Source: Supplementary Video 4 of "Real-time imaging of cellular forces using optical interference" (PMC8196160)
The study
The authors develop WARP, a label-free force-imaging method. Cells are cultured on a soft, elastic microcavity (about 8 µm of silicone elastomer between two semi-transparent gold mirrors). Reflection images at two rapidly alternating red wavelengths are converted into maps of how far the top mirror is displaced by the cell.

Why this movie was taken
It tests the method at high frame rate on a heart muscle cell. The cell is a primary cardiomyocyte from 1-3-day-old C57 mouse pups, cultured 2-3 days on a fibronectin/gelatine-coated chip; no drug treatment is mentioned for this movie. Left: brightfield image. Right: WARP displacement map of the chip surface; the colour bar is in nm, from -300 (black/purple) through 0 (yellow-orange) to 150 (white), with zero set from a uniform area of the chip. No fluorescent marker is used. Recorded at 100 fps and slowed 10-fold; the printed clock runs from 0.01 to 14.95 s. Scale bar 20 µm.

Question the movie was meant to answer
How does the surface displacement under the cell behave over time and space, and how does it compare with what is visible in brightfield?

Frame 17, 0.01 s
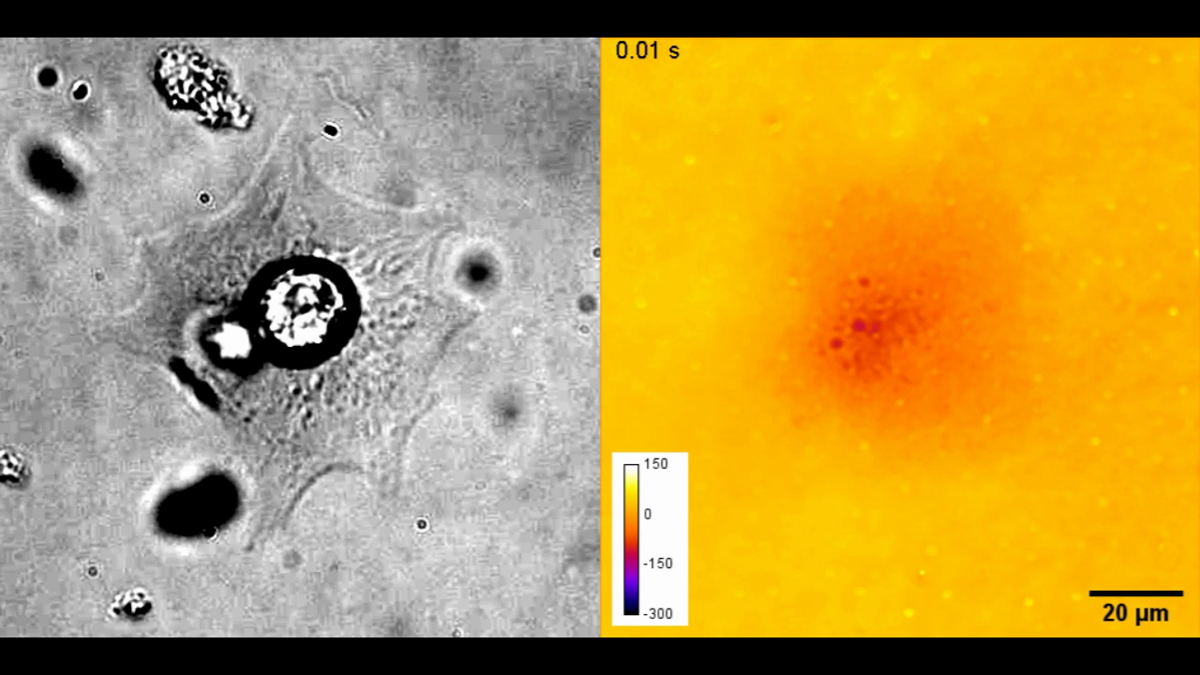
A single neonatal mouse cardiomyocyte is spread over the soft chip, probably relaxed between beats. Brightfield shows a flat, polygonal cell with granular cytoplasm, and its edges curve inward between pointed corners, as expected when a tensed cortex is held by adhesions at the corners. The rounded, refractile bodies over its middle are probably dead cells or debris stuck on top.

In heart muscle cells generally, an action potential opens L-type calcium channels, and the entering calcium triggers more release from the sarcoplasmic reticulum. Calcium binding to troponin lets myosin pull on actin and shorten the sarcomeres. Integrin adhesions pass that tension to the substrate, and the cell relaxes as SERCA and the sodium-calcium exchanger clear calcium. Young cultured cells often do this spontaneously. The WARP map will show whether each contraction displaces the surface vertically, where, and how fast, even where brightfield shows little.

At present the surface sinks in a broad, shallow dip of tens of nanometres under the cell body, with a few micrometre-sized spots exceeding roughly 100 nm, while the surroundings stay near baseline. This suggests modest resting tension pressing the cell body down; the spots may be local pushing sites. One frame cannot confirm diastole; the coming beats must.

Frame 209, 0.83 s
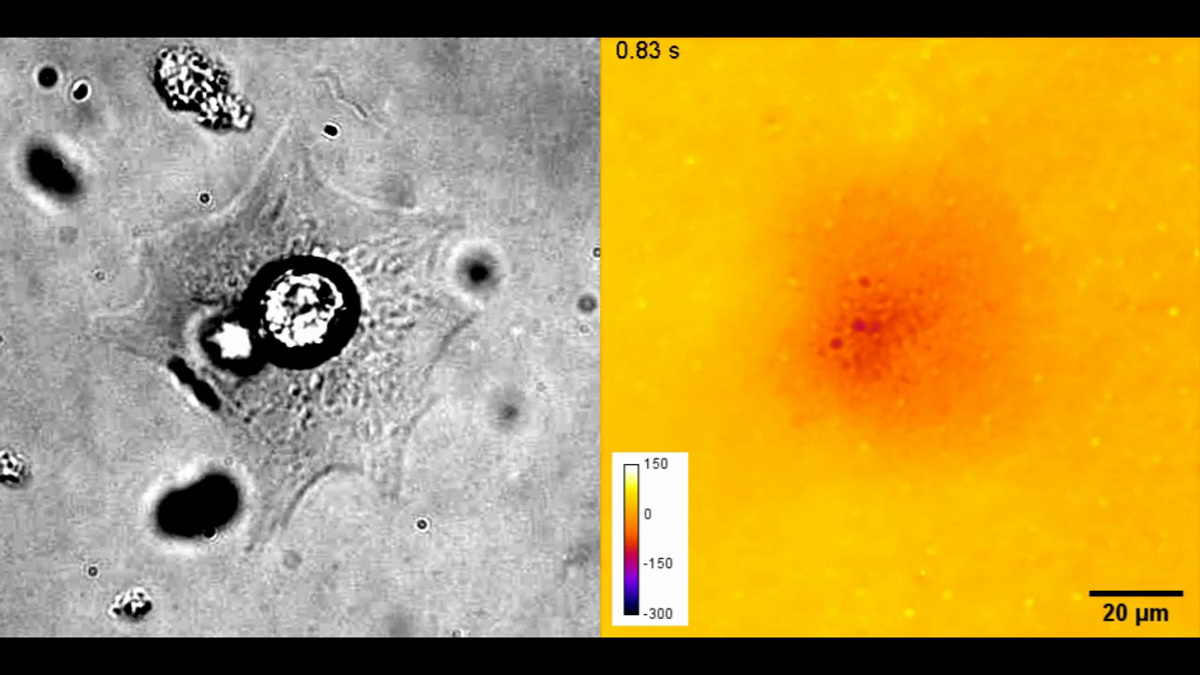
The cardiomyocyte has completed one beat and returned to rest, which supports reading the first frame as diastole. The contraction peaked about 0.1 s after it began: the surface under the body sank to -300 nm or beyond, where the scale saturates, while discrete patches rose roughly 100 nm near its pointed corners. Shortening myofibrils probably pull inward and up on the corner adhesions, and the cell body presses down to balance them. On gold-coated cavities the same pattern, down under the body and up at the anchored edge, may also come from horizontal tension bending the stiff mirror [PMC12643016], so the central dip need not be a direct push.

Release was slower than onset: by 0.27 s the corner lifts had almost gone and the dip was about half as deep. It was near baseline by 0.42 s, with a faint residue fading afterwards, as expected when calcium clearance and cross-bridge detachment limit relaxation. Brightfield shows only a slight contraction, with granules and margins drawn inward by a few tenths of a micrometre, so the anchored cell shortens very little. The small spots persisted in place throughout, so they are probably static features rather than beat-driven pushing sites.

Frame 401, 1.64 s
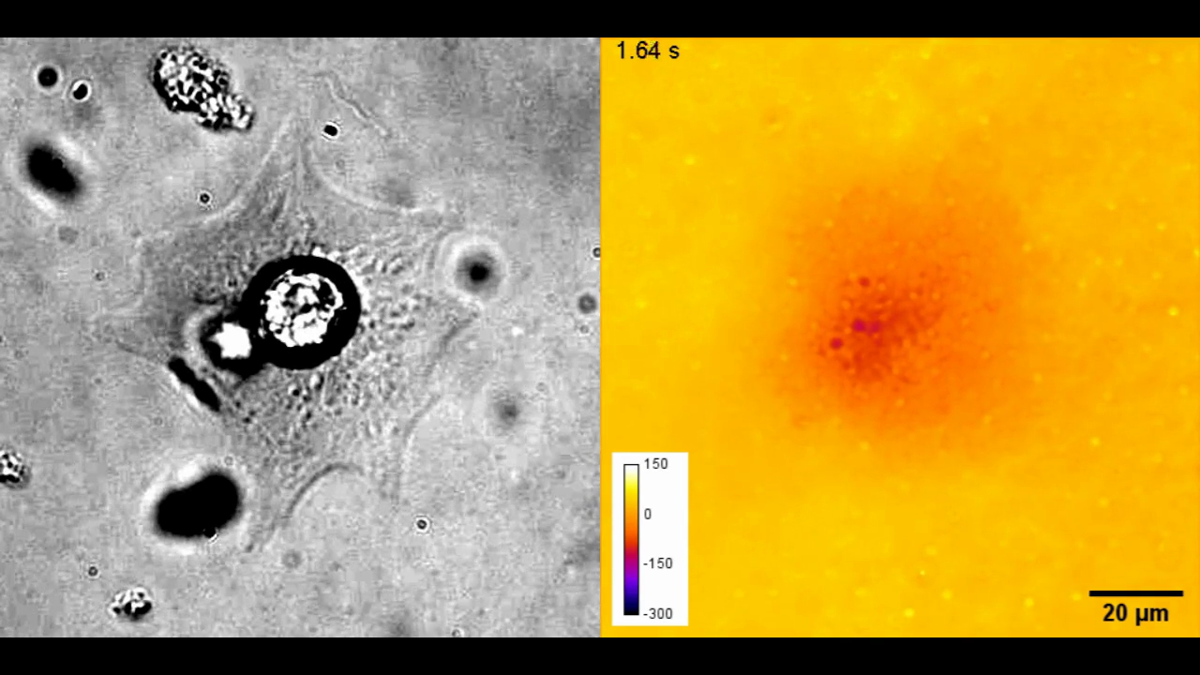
The cardiomyocyte fires a second beat that repeats the pattern of the first. Its body stays at rest through 1.08 s, then contracts abruptly and peaks near 1.2 s, with the surface beyond -300 nm and discrete lifts beside the same corners. The dip is about half as deep by 1.37 s and almost at its resting level by 1.49 s. The two beats begin about 1.1 s apart, equivalent to roughly 55 beats per minute and far below a mouse heart's rate, though one interval cannot establish a rhythm. With no pacing mentioned, firing is probably spontaneous; isolated mouse cardiomyocytes in culture beat on their own at widely different intervals, from about 0.1 to 5 s [PMC8178324].

The corner lifts are about a tenth lower than in the first beat, so this contraction is slightly weaker. A short rest may have left less calcium to release, but two beats cannot show that. Recurring lift sites suggest the same adhesions carry the load each time. The resting dip returns almost unchanged, consistent with stable resting tension and elastic recoil of the chip. The small spots remain visible within the contracted dip, again favouring fixed local features over structures recruited by each beat.

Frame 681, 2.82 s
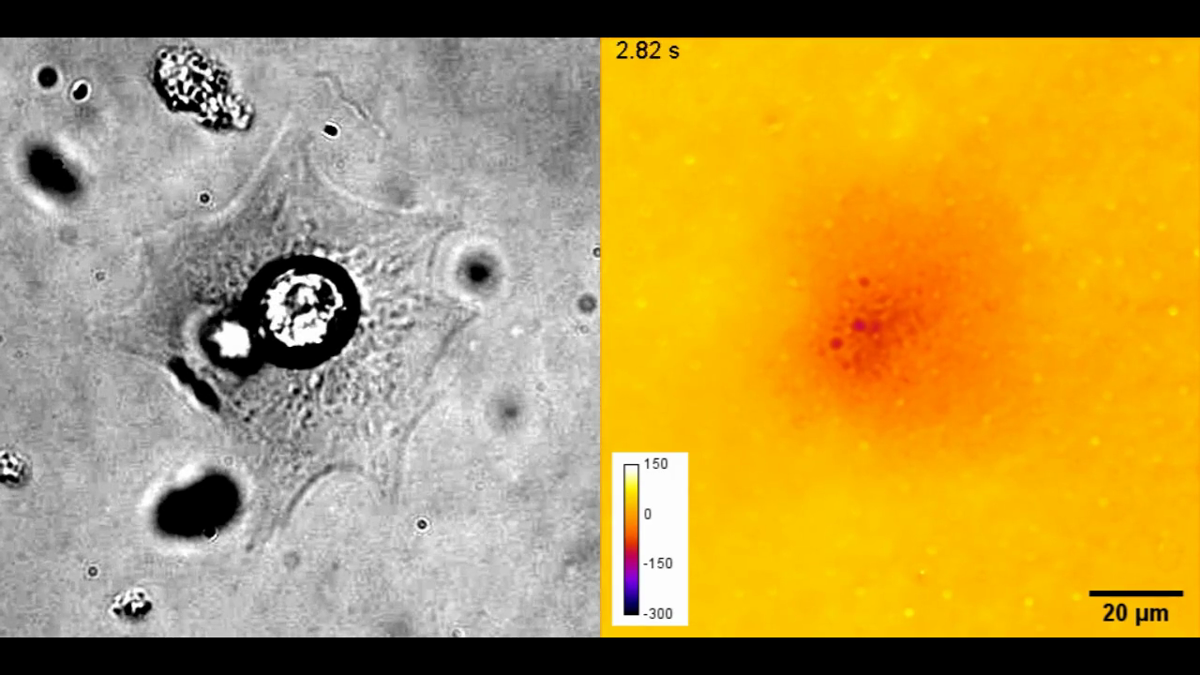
The cardiomyocyte stays in diastole for essentially this whole interval, with no contraction near 2.2 s, when one would have begun if the first interval of about 1.1 s had repeated. Neither the deep central dip nor the corner lifts return, and a beat with the earlier slow release could hardly have gone unseen. The firing is therefore irregular so far.

Isolated neonatal myocytes often beat unevenly, because small changes in pacemaker current or in sarcoplasmic reticulum calcium release can delay the next action potential. A failed or subthreshold excitation would look the same here, since the map reports force, not voltage or calcium.

The pause also isolates the resting state. The shallow dip under the body eases by a few more nanometres and then holds for over a second without a beat. It is therefore probably sustained tension from the cytoskeleton rather than unfinished relaxation. The small spots stay in place too, confirming they need no contraction. At the very end the centre sinks by a few nanometres while its surroundings rise slightly, probably the first trace of the next contraction.

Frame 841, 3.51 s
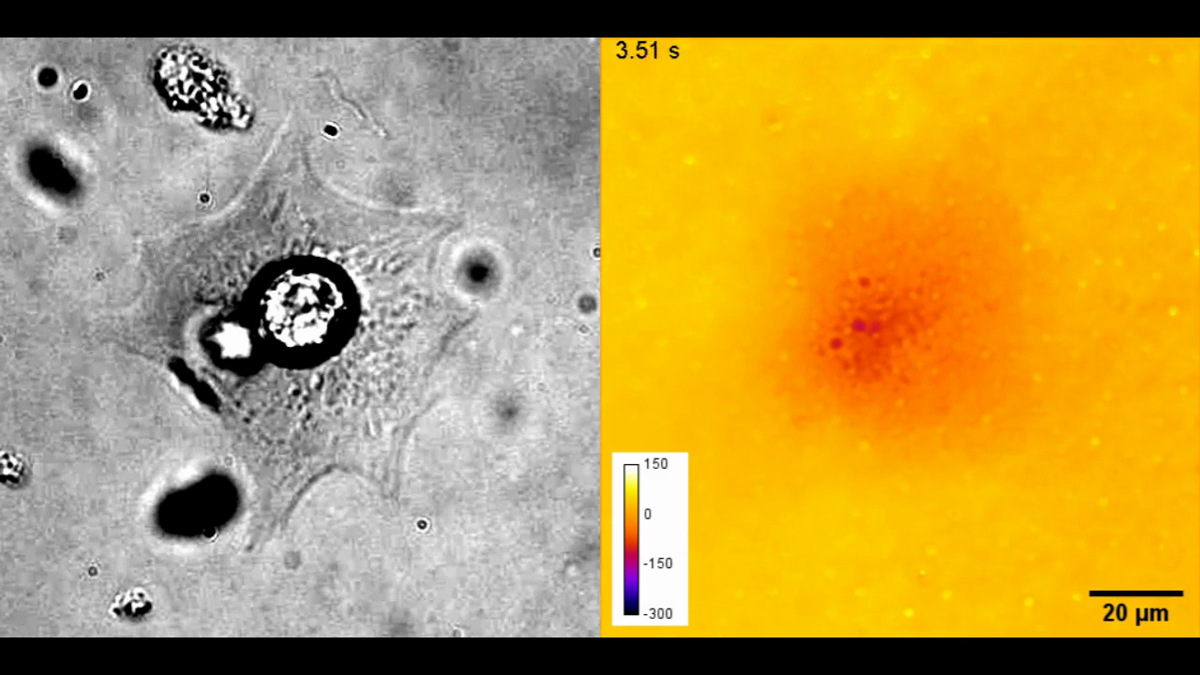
The cardiomyocyte ends its pause with a third beat and relaxes again. Its body goes from rest to pressing the surface beyond -300 nm in less than 0.1 s and is still near that depth at 2.95 s, while lifts return beside the same pointed corners. The long rest therefore left the load-bearing adhesion pattern intact. Saturation hides the greatest depth, but the unsaturated corner lifts are about 15% higher than in the second beat, so this contraction is modestly stronger; a longer rest could allow more calcium reloading, though this is one comparison.

The beat comes about 1.7 s after the second, well short of two 1.1 s intervals. A regular pacemaker that simply dropped one beat is therefore unlikely; delayed or reset spontaneous firing fits better.

Relaxation has two phases. The dip shrinks to about -200 nm by 3.05 s and is mostly gone by 3.17 s, but a central residue fades slowly through 3.51 s. Rapid calcium removal and cross-bridge detachment probably drive the first phase; remaining calcium, or viscoelastic recoil of cell or chip, could produce the tail. This refines my earlier reading: the resting dip soon after a beat includes slow recovery on top of sustained tension.

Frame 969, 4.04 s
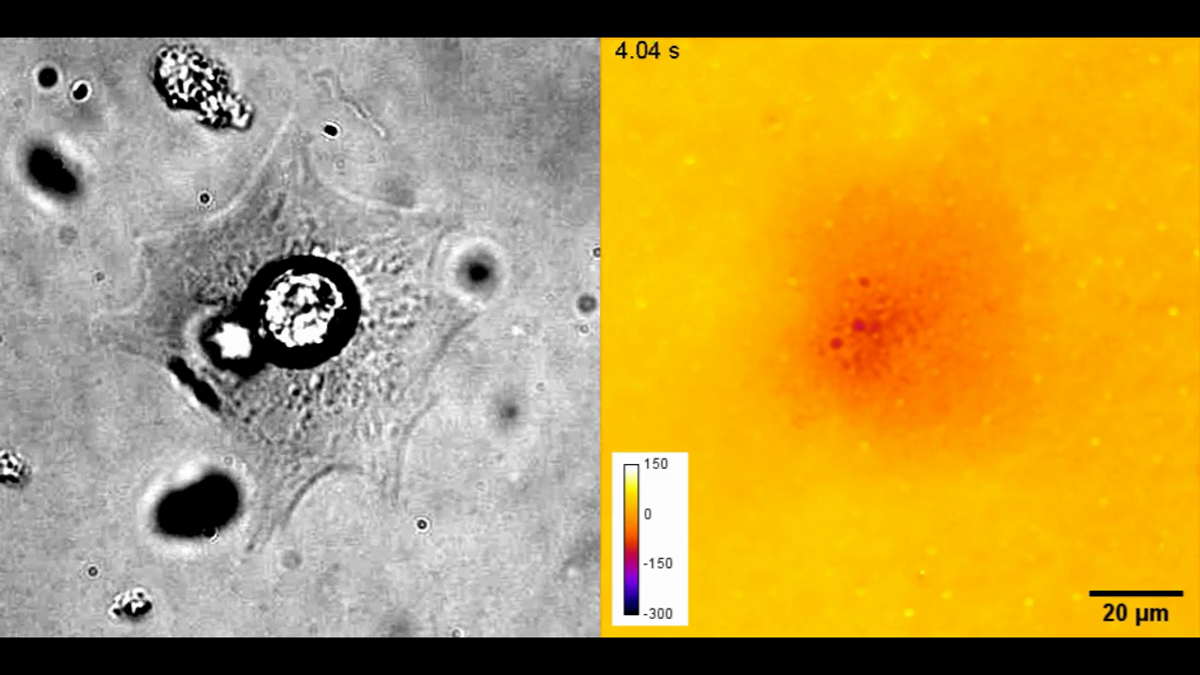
The cardiomyocyte stays in diastole throughout this interval. Neither the deep dip nor the corner lifts return, and the cell's edges and granules hold still in brightfield. By 4.04 s about 1.1 s has passed since the third beat's peak, the same as the first peak-to-peak interval, yet no new contraction has begun. This interval will therefore be at least slightly longer than the first, but it is too early to call it another long pause.

The slow tail of relaxation is nearly finished: the central dip fades only slightly and then levels off at tens of nanometres, as it did in the earlier pause. That return to a similar floor supports sustained cytoskeletal tension beneath a slowly decaying component. The decay could be residual cross-bridge activity or viscoelastic recovery, and displacement alone cannot separate them. Underneath, pacemaker current or sarcoplasmic reticulum calcium reloading is probably moving the cell toward its next firing, but neither is visible here.

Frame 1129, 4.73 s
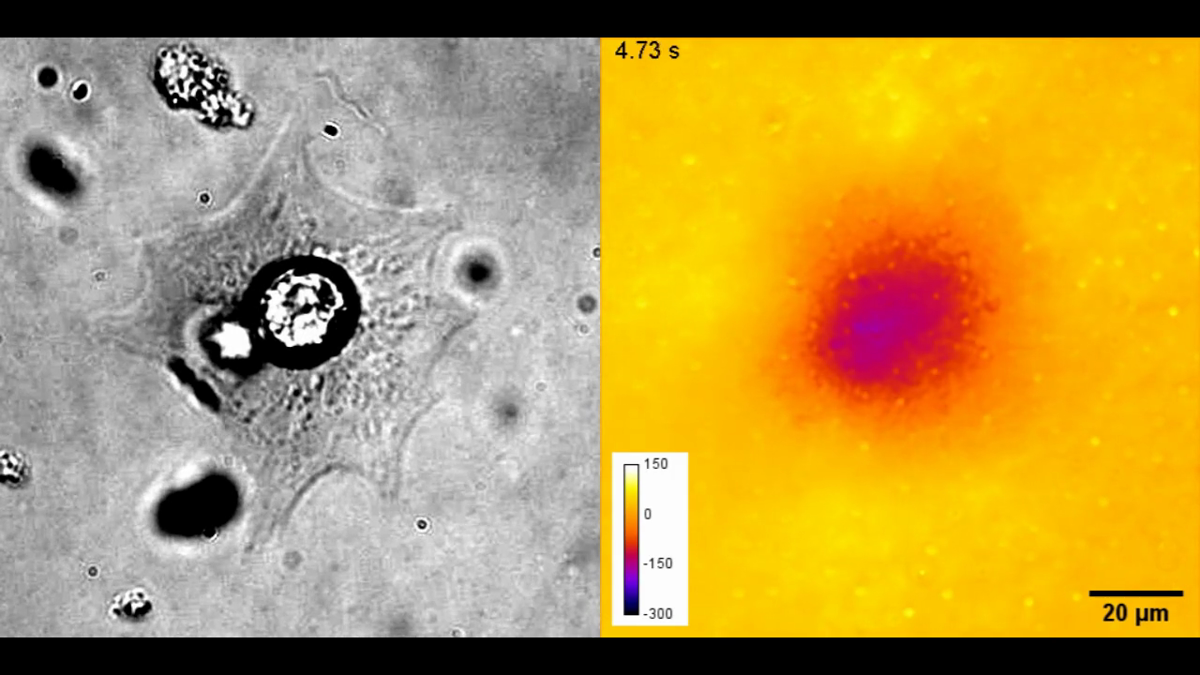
The cardiomyocyte fires its fourth beat. It stays in diastole through 4.40 s, then its myofibrils contract: by 4.50 s the body has begun pressing into the chip, and by 4.63 s the centre reaches about -300 nm while lifts return beside the same corners. At 4.50 s the dip is narrow and the lifts barely show. Tension may reach the corner adhesions later, but the flat, sharp-edged dip could also arise if the surface moved between the two wavelength exposures, so I would not infer a delay.

The half-recovered dip at 4.73 s shows that early release is fast too; the slow tail is what lengthens relaxation, probably as calcium clearance and cross-bridge detachment finish.

This beat follows the third by about 1.7 s, matching the preceding interval. My "irregular" verdict may therefore be too strong: the cell may have settled into a slower rhythm, near 35 beats per minute, or the first 1.1 s interval may have been the exception. More beats must decide.

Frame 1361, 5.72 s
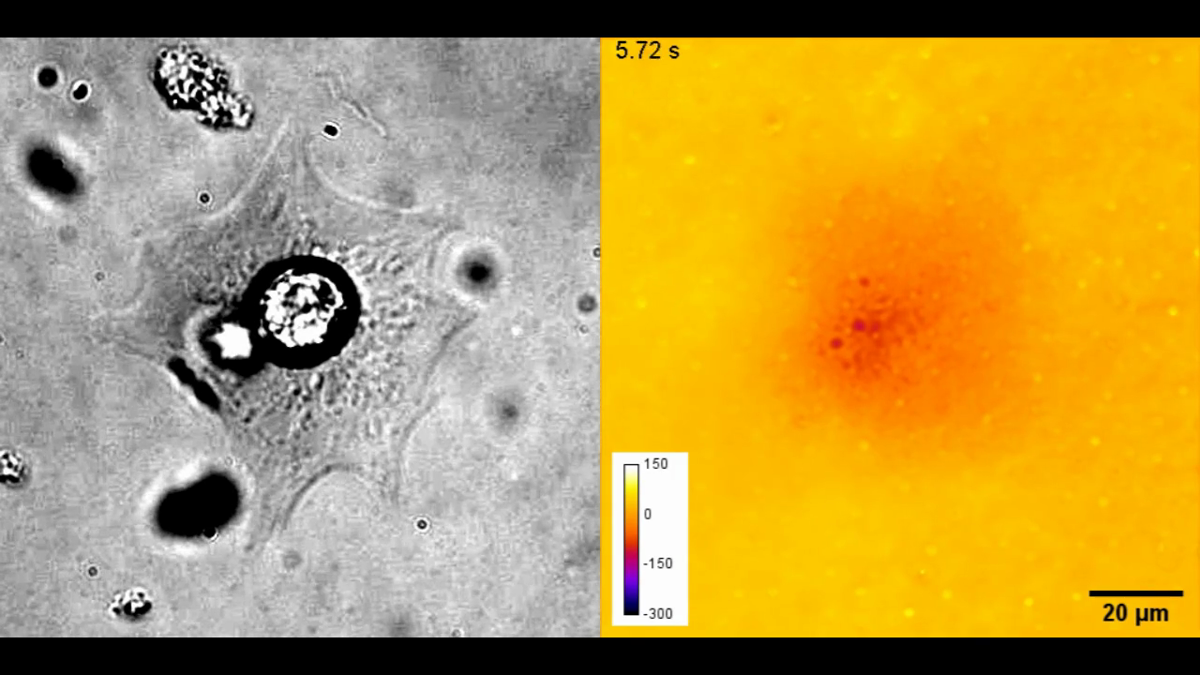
The cardiomyocyte completes its fourth relaxation and then stays in diastole. Most of the remaining dip disappears between 4.73 and 4.89 s. The last central residue shrinks a little by about 5.2 s, then levels off at tens of nanometres. The same fast-then-slow recovery after each beat suggests consistent calcium clearance and cross-bridge detachment, with a small slow component from the cell or the chip.

By 5.72 s about 1.1 s has passed since the fourth peak, when a beat at the first interval would be peaking, yet neither the deep dip nor the corner lifts have returned. This favours the slower rhythm of about 1.7 s, though the fifth beat must confirm it.

The residual dip is off-centre, and the fixed spots lie in the region covered by the refractile bodies. A thicker or stiffer part of the cell could press harder there, but those bodies might also disturb the optical reading, so I would not assign the spots to adhesions.

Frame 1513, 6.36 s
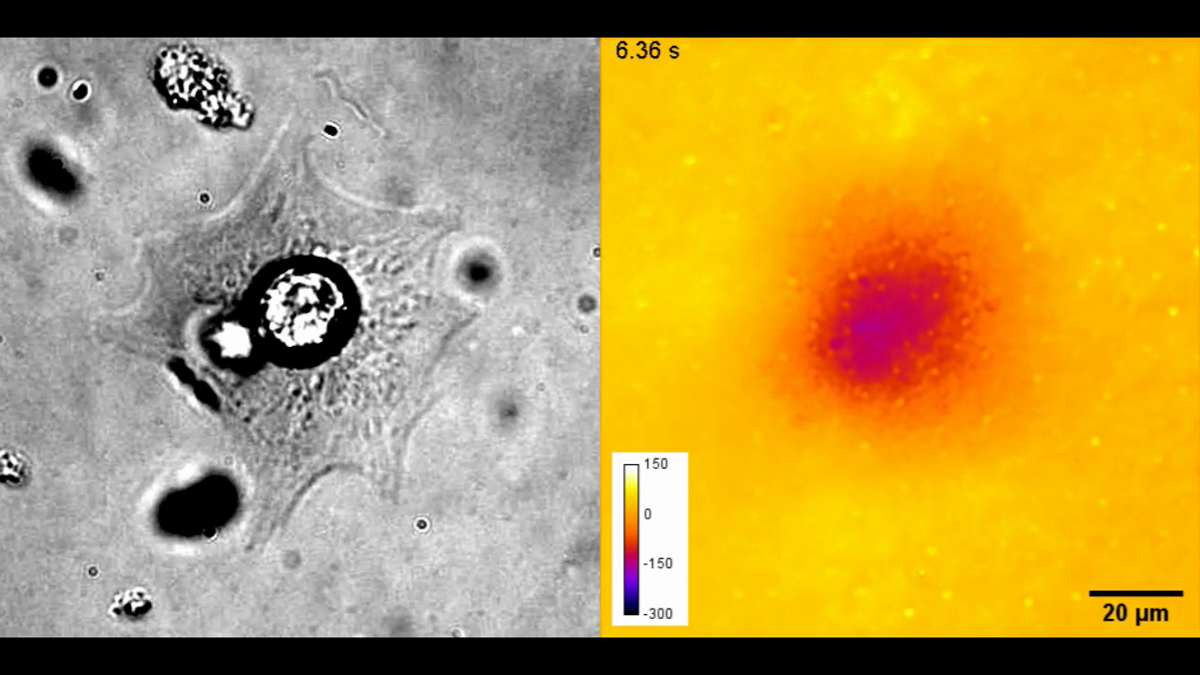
The cardiomyocyte fires its fifth beat. It is at rest through 6.03 s and strongly contracted by 6.16 s, with the surface under its body beyond -300 nm and lifts beside the same corners. The last three intervals are close to one another, at about 1.73, 1.66 and 1.62 s. The cell has therefore held a fairly regular rhythm near 36 beats per minute since its second beat, and the first 1.1 s interval is so far the exception. An early extra excitation could explain that interval, but force alone cannot show it.

Release changes the load pattern. At 6.26 s the centre has become shallower and the corner lifts weaker, yet the dip is wider. Probably, as myofibrils let go of the corners, the steep push-pull gradient flattens and the elastomer's dip spreads. By 6.36 s the lifts are nearly gone and the centre is near -150 nm, while brightfield again shows hardly any shortening.

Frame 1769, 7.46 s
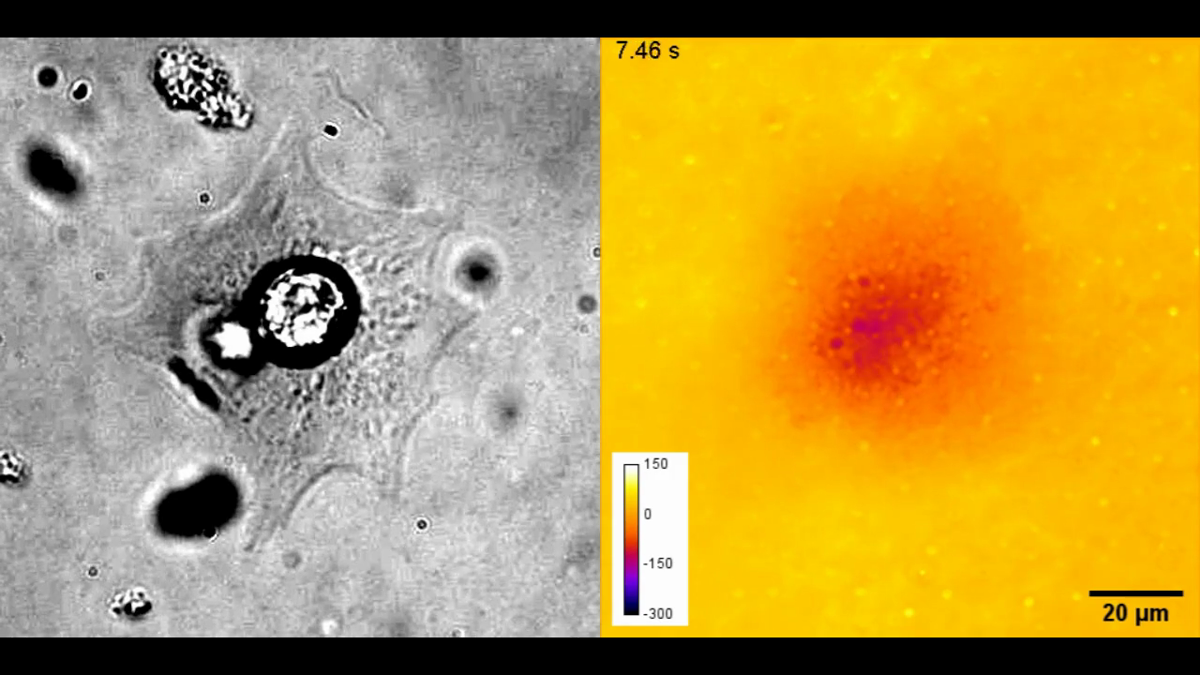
The cardiomyocyte fires its sixth beat early. It finishes most of its relaxation from the fifth by about 6.7 s and stays at rest through 7.08 s. The contraction begins near 7.1 s and peaks near 7.2 s, with the surface again beyond -300 nm and lifts beside the same corners. This is only about 1.0 s after the fifth beat began, so my view that 1.1 s was a one-off exception in a regular rhythm no longer holds. The cell mixes short and long intervals, perhaps because pacemaker current or spontaneous sarcoplasmic reticulum calcium release sometimes triggers it sooner.

Even the short diastole allows the fast release and most of the slow tail to finish: the resting dip before this beat is only about 3 nm deeper than before beats with long rests. The corner lifts are as high as in the fifth beat, so the short rest did not weaken the contraction. By 7.46 s the corner lifts are gone and the central dip is near -100 nm, again a quick release.

